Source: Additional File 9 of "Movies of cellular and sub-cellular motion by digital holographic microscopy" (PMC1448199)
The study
The authors build an off-axis digital holographic microscope (532 nm pulsed laser, Mach-Zehnder type layout, CCD camera), record holograms of living cells and microbes, and compute amplitude and phase images from them at a numerically chosen focus.

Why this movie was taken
It is the raw hologram part of a time-lapse of living, unstained mouse-embryo fibroblasts (3T3); amplitude, phase, unwrapped phase and 3D optical-thickness versions are separate files. No treatment or fluorescent marker is mentioned. Grey level is the recorded light intensity where the object and reference beams interfere, so fine fringes may be present; holograms are recorded out of focus, before reconstruction. Single panel, 4 selected frames, image area 170 × 170 µm. The time between frames is not stated, and no clock or scale bar is visible. The first and last frames supplied look almost entirely black, possibly a file-decoding problem, so their content could not be checked.

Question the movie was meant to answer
Can living fibroblasts be followed over time in recorded holograms, and what, if anything, changes in their position or shape between frames?

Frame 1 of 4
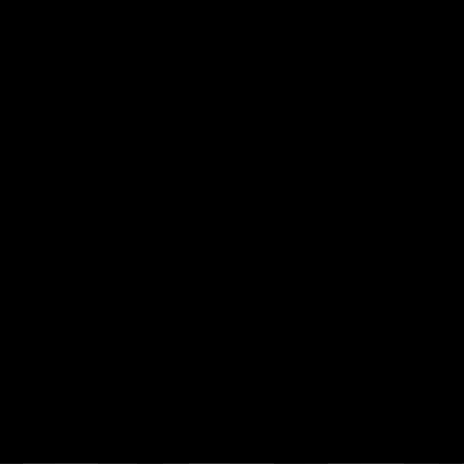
The system is a culture of living 3T3 fibroblasts, mouse-embryo connective-tissue cells that grow attached to a surface. In other work, such cells crawl by repeating protrusion of an actin-driven front, retraction of the rear and forward translocation of the body (PMC7463699), typically at tens of micrometres per hour or slower, and they round up to divide.

Unstained fibroblasts absorb little light, but their protein-rich cytoplasm and nucleus slow it relative to the medium. Each cell therefore delays the object beam, most where it is thickest, and should bend and shift the interference fringes. The experiment asks whether that delay lets position and shape be followed over time without labels.

No fibroblast can be recognised in this hologram as it opens: the field is black except for one line along an edge. That blackness is a decoding fault and no sign of missing or dead cells. The line itself probably keeps a sliver of the real recording, because its segment lengths and grey levels, read alternately, trace a smooth wave of about three fringes. A sliver that small cannot show a cell.

The companion optical-thickness movie, presumably made from the same four holograms, does give a baseline. About a dozen narrow fibroblasts share the 170 µm field, leaving most of the surface bare and touching one another through thin processes; their bodies delay light by roughly 0.3 to 0.8 µm of optical path, or about 0.6 to 1.5 fringes. One is a long spindle with a thin process ahead of it, a side contact with a neighbour and a forked rear.

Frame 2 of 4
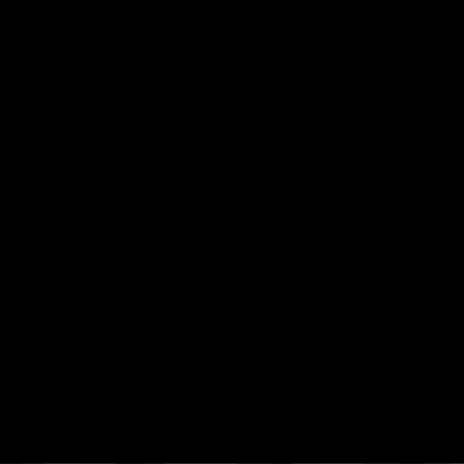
The fibroblasts' behaviour over this interval cannot be read from the hologram itself, because no cell outline or diffraction halo appears in either frame. The fringe sliver left along the edge shifts by about 0.07 of a fringe, some 40 nm of optical path. A cell body should shift fringes by about a whole fringe across a two-dimensional patch, so this small step more probably reflects drift between the two beams than cell motion.

The companion optical-thickness movie suggests what the cells were doing, if its frames match these one to one. There the long spindle-shaped fibroblast crawls along its own axis: its tapered front, its body and the fork at its rear all advance about 6 to 8 µm, while most neighbours stay within about 2 µm of one another. The front and rear move nearly together, so the whole cell translocates and does not merely stretch. Probably actin-driven protrusion leads and myosin II contraction brings the rear along, but nothing here reports either protein.

A cell cut by the border changes from apparently hollow to thick over the same step. That is most likely a phase-unwrapping error being resolved, and not swelling. The unstated frame interval leaves the crawling speed unknown.

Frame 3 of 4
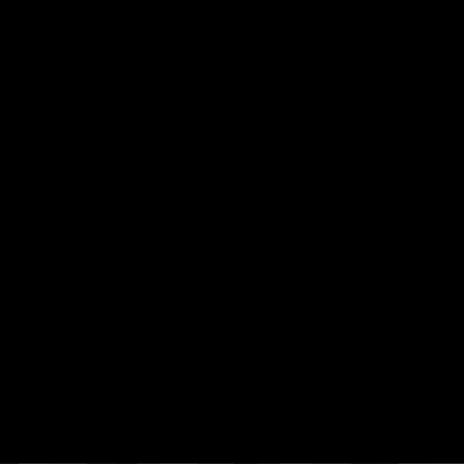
The fibroblasts again leave no readable outline or diffraction halo in the hologram, so this frame alone neither shows nor excludes movement. The fringe sliver along the edge shifts by about 0.14 of a fringe, some 75 nm of optical path, while its spacing stays nearly the same. A uniform shift of that kind fits drift between the beams better than a cell margin, which should bend the fringes locally, although so small a sample cannot settle it.

In the companion optical-thickness movie, the spindle-shaped fibroblast keeps going in the same direction but covers less ground, about 4 µm relative to its neighbours. Its rear fork follows by about 3 to 4 µm, so the rear is still keeping up with the front. The neighbour joined to its side also lies 2 to 3 µm from where it began, and may be tugged by the shared contact.

Several cell bodies also look optically thicker than before, by about 0.01 to 0.08 µm in three sampled bodies. Bare substrate rises by about 0.04 µm in some areas at the same time, so much of this gain is probably a shift in the reconstruction's baseline and is weak evidence for swelling or rounding. In other work, NIH-3T3 lamellipodia can retract within 30 minutes (PMC3149607); with no stated interval, such margin dynamics cannot be timed here.

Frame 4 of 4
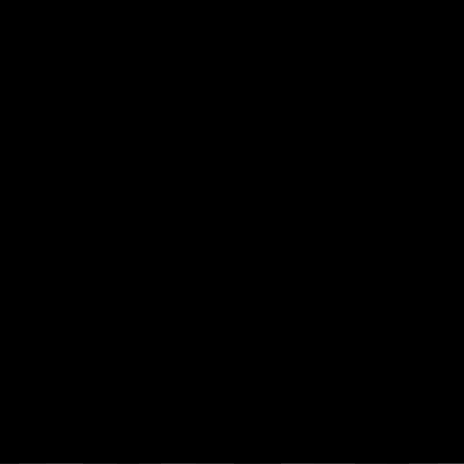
The fibroblasts show no readable change in this last hologram, which again lacks any cell outline or diffraction halo. The fringe sliver along the edge steps back by about 0.05 of a fringe, some 27 nm of optical path. The shift has reversed sign, as a drifting interferometer could do, and it does not look like the steady advance of a cell edge.

In the companion optical-thickness movie, the spindle-shaped fibroblast nearly stalls. Its front and body move only about 1 to 3 µm relative to the neighbours, close to the measuring error, after the larger steps before. Its free rear process is now visibly shorter than at the start, which fits a trailing edge being drawn in after the body has moved, although the raised background there hides its tip. No cell rounds up and no cell divides in that movie.

The movie's question therefore gets a split answer: these holograms as decoded cannot be followed cell by cell, but the reconstruction presumably made from them shows that holography did record the fibroblasts and that one of them migrated. The black field is a fault of the file and says nothing against the method.

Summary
Fibroblasts of the 3T3 line crawl by coupling actin-driven protrusion at the front to integrin adhesion beneath the cell and myosin II contraction that draws in the rear; this is known from other work. Their cytoplasm and nucleus delay light in proportion to thickness and refractive index, so protrusion, retraction or rounding should shift the fringes of a hologram without any label.

No cell is readable in the hologram frames themselves. Each is a full square field left black except for one lit line along an edge, and no cell outline or diffraction halo appears from frame 1 to frame 4. The line is probably a misread sliver of the true recording, since it yields about three fringes per frame. Those fringes shift by about 0.07, 0.14 and 0.05 of a fringe between successive frames, the last two in opposite directions, which most likely reflects drift between the beams.

The companion optical-thickness movie, presumably made from the same four holograms, supplies the biology. About a dozen fibroblasts form a loose network with much bare surface. One spindle-shaped cell crawls along its axis by about 7, 4 and 1 to 3 µm in the three intervals, some 12 to 14 µm in all, and its rear process shortens. Most other cells stay within about 2 to 3 µm, and none rounds up or divides.

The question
The four hologram frames as decoded do not answer the question: no fibroblast can be identified in them, so position and shape cannot be followed there. The lack of visible change is not evidence that the cells stayed still, died or were absent, nor that holography failed. The companion reconstruction answers it in part: living fibroblasts can be followed, one changes position clearly while keeping its spindle form, and most change little. Matching that movie to these holograms frame by frame is an assumption, and without the frame interval no speed can be given. The apparent thickening of several bodies in frames 3 and 4 comes with a rise in parts of the bare background, so it is weak evidence for a change in the cells.

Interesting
In the companion movie the moving cell advances front, body and rear almost together and then slows, while neighbours a few tens of micrometres away hardly move. Motility is therefore uneven between cells in one field, which is well supported for this one cell over these four frames. In other work, fibroblasts migrate discontinuously, with irregular, abrupt retractions of a narrow trailing edge (PMC10881163); the slowing here could be part of such a cycle, but four frames cannot show one.

Two guesses could be tested. First, the neighbour attached to the spindle's side shifts about 3 µm, so the moving cell may pull on it through their contact. Cutting the contact, or inhibiting myosin II, should stop the neighbour from following.

Second, a fibroblast may redistribute its mass without growing as it moves. Phase integrated over the whole cell reports dry mass and is largely insensitive to water content (PMC7463699), so it should stay nearly constant while area and peak thickness change in opposite directions, provided the background is first levelled. Peak thickness alone would not separate this from volume change, because adherent cells lose volume as they round for mitosis (PMC2198941). Unilluminated control cells would show whether laser exposure alters their behaviour.

